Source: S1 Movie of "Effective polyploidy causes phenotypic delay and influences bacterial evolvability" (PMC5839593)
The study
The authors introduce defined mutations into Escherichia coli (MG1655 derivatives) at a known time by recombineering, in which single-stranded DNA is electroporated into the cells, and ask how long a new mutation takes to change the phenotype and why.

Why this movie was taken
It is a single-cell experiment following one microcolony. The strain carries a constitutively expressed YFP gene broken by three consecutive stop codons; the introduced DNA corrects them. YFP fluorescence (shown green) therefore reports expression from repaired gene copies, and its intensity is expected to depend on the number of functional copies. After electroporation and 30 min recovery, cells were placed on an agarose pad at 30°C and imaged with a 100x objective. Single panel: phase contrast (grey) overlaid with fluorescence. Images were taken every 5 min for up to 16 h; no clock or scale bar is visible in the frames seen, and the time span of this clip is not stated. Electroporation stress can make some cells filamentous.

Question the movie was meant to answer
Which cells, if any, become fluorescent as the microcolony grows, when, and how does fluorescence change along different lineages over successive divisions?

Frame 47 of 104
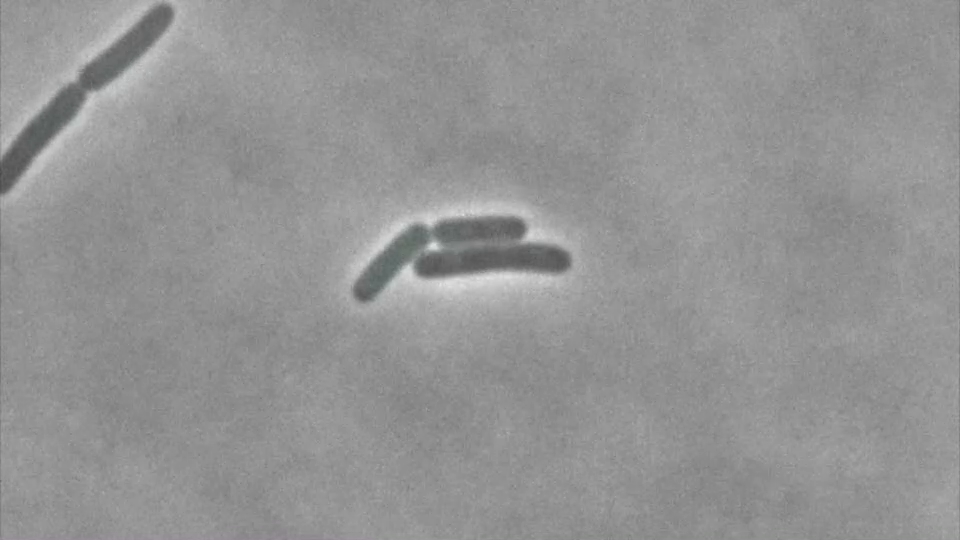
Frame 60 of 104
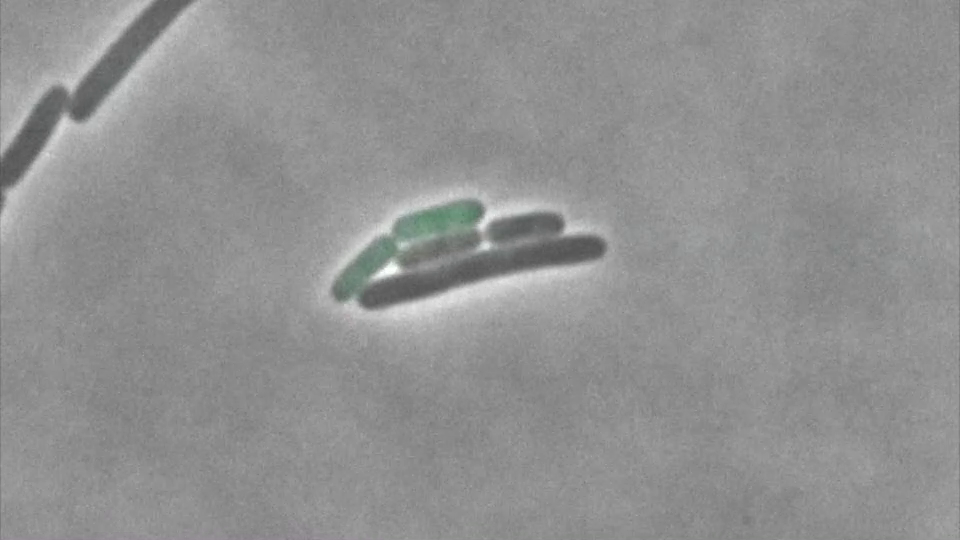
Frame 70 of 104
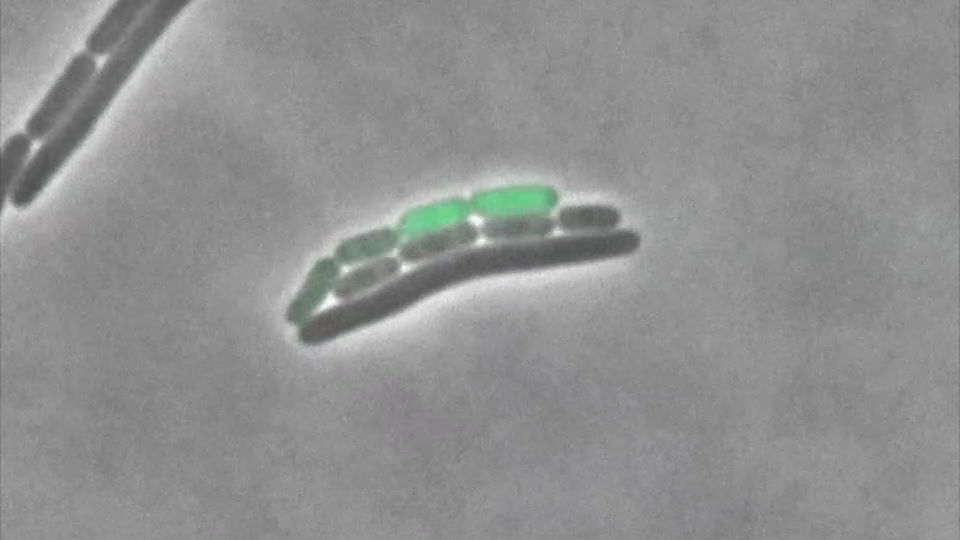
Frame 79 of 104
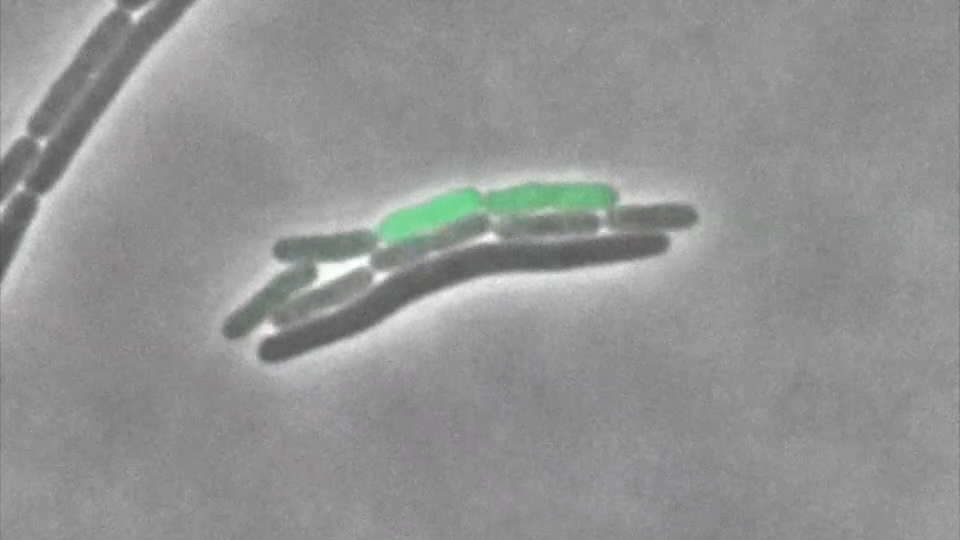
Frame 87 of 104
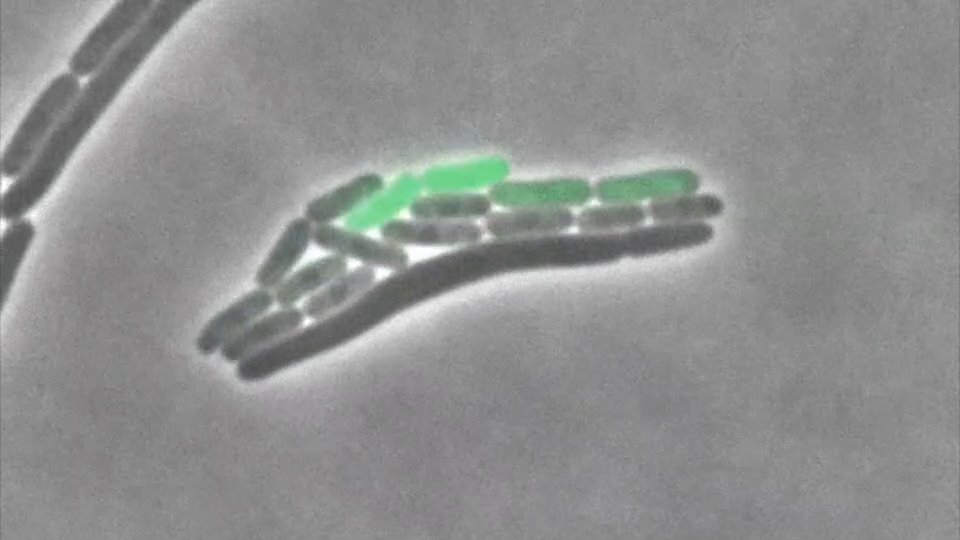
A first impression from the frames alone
Repeated one-sided inheritance of the edit ends in a pure line after about four divisions. Seen: YFP appears in one granddaughter; at the divisions near frames 56 and 68-70 one product keeps brightening or stays bright while the other fades; at the divisions near 86-87 and 98-99 both products stay bright. Established: single-stranded recombineering usually edits one strand of one gene copy, and overlapping replication gives several copies per cell. Inference: four successive one-sided divisions fit roughly sixteen strand equivalents, or eight duplex copies, in the founder. This pattern suggests copies are partitioned in an orderly, pedigree-preserving way, keeping sister copies together, because random partition would often mix edited copies into both daughters and delay purity.

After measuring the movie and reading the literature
Edited gene passes down one line until pure
In this one bacterial family a repaired glowing gene appears to pass mainly to one daughter at each of four divisions, until all daughters of that line stay bright; the source paper already plots this family tree and gives the same explanation.

Three tests that the full reading needs could not be run: counting gene copies, unclipped fluorescence of the final bright cells, and a second colony. A fourth, whether the second-division sister stops making YFP, came out unclear.

In this one colony, 4 of 4 successive divisions left one brightening line and one dim or fading sister; then 3 of 3 divisions of bright cells gave two bright daughters. The clip holds 50 distinct time points over 245 min.

I summed green minus red over each branch. The founder's other daughter, a filament, never lights up. The second-division sister stays weak while the edited branch climbs. The third-division sister doubles its total in 30 min, then stays flat until 185 min. That lag may be protein still maturing (inference). The fourth-division sisters start equally bright, so the "fading" comes only after about ten minutes.

The fourth division gives the cleanest test. From 175 to 245 min the fading branch quadruples in length while its total stays between 8,559 and 10,379; brightness halves every 37 min against a length doubling of 34 min. Dilution accounts for this, although the total is not perfectly flat and early points are partly clipped.

One branch does not settle. I first put all faint green in the second-division sister down to glare. A glare model fitted on empty agarose leaves a residual there of about 2-6 units, against about 0.5 in the filament, and Fig 3B shows a late dark-green pair in that clade. It may be old protein, light spread inside packed cells, or a little synthesis. So 2 of 4 sisters fit cleanly, 1 with a lag, and 1 is unresolved.

Copy number and order are inferred. The authors place integration before the first division of the arrowed daughter, so perhaps only three divisions are informative. One edited copy dealt at random would stay in one line with probability 0.33, 0.012 or 0.0000056 for two, four or eight copies. That favours order only if no edited copy entered a sister.

None of the reading is new. Fig 3A-C is this colony and its genealogy. The text gives asymmetric inheritance, dilution and one of sixteen strands, or eight chromosomes; Fig 4C supports eight by another assay. The Methods assume that mutant chromosomes remain together and name random segregation as the alternative. What remains is a YFP balance on one colony. Related papers report non-random strand inheritance in E. coli and random partition in Thermus. The finding is real but ordinary, and already in the source paper.

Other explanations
1) Unequal YFP protein partition or expression noise, no gene difference. Against: fourth-division sisters start equally bright, then diverge for 70 min with a near-flat total in one. About 3%.
2) Looser or random dealing of copies. For: unexplained weak green in the second-division sister and a late green pair there in Fig 3B; one selected colony. Against: no bright cell arises in any discarded branch by t=245; low calculated chance with four or more copies. About 20%.
3) More than one strand or copy edited. For: 6 of 25 colonies in the paper had several pure lineages. Against: only one bright clade here. About 10%.
4) Integration after the founder's division. For: the paper places it only before the first division of the arrowed daughter, and the filament branch never lit. Leaves 3 informative divisions rather than 4 and halves the copy estimate. About 40%; does not alter the main mechanism.
5) Bleaching causes the fading. Against: near-flat total as length quadruples. It could hide a small synthesis. Under 5% as main cause.
6) Glare and clipping. Glare is measured in empty agarose and explains much of the green in cells touching bright ones (for example 12.5 of 16.4 at frame 87), but not all of the weak signal in the second-division sister. Clipping explains the apparent equality of the late bright cells.

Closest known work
PMC5839593 (source, opened) is the nearest: same colony, same explanation, same 16-strand/8-copy reasoning, same ordered-segregation model. Left as new: only a total-YFP balance for discarded sisters and a rough random-dealing calculation, both on one colony. PMC7307788 (opened in passages): models polyploidy and dilution delays, one in c lineages resistant; no such pedigree seen in the passages read. PMC8379921 (opened in passages): non-random template-strand inheritance in E. coli through MukBEF, about 71% old-pole retention, under conditions avoiding overlapping replication; a different property. PMC6469415 (opened in passages): random copy partition in polyploid Thermus, the contrasting case. PMC10399855 (abstract opening only): loss of resistance alleles from polyploid replicons.

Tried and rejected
Automatic segmentation over-split and merged cells; replaced by hand-drawn centre lines checked by overlay. Third-division sister values after frame 79 rejected: not every cell included, and glare from touching bright cells. My first view that glare explains all late green in discarded cells was tested with a glare model fitted on empty agarose and rejected for the second-division sister: weak signal remains. That model may understate light spread inside packed cells and used clipped sources, so it does not prove synthesis either. Copy number from synthesis rate not pursued because of maturation lag and clipping. Literature searches found no closer pedigree report.

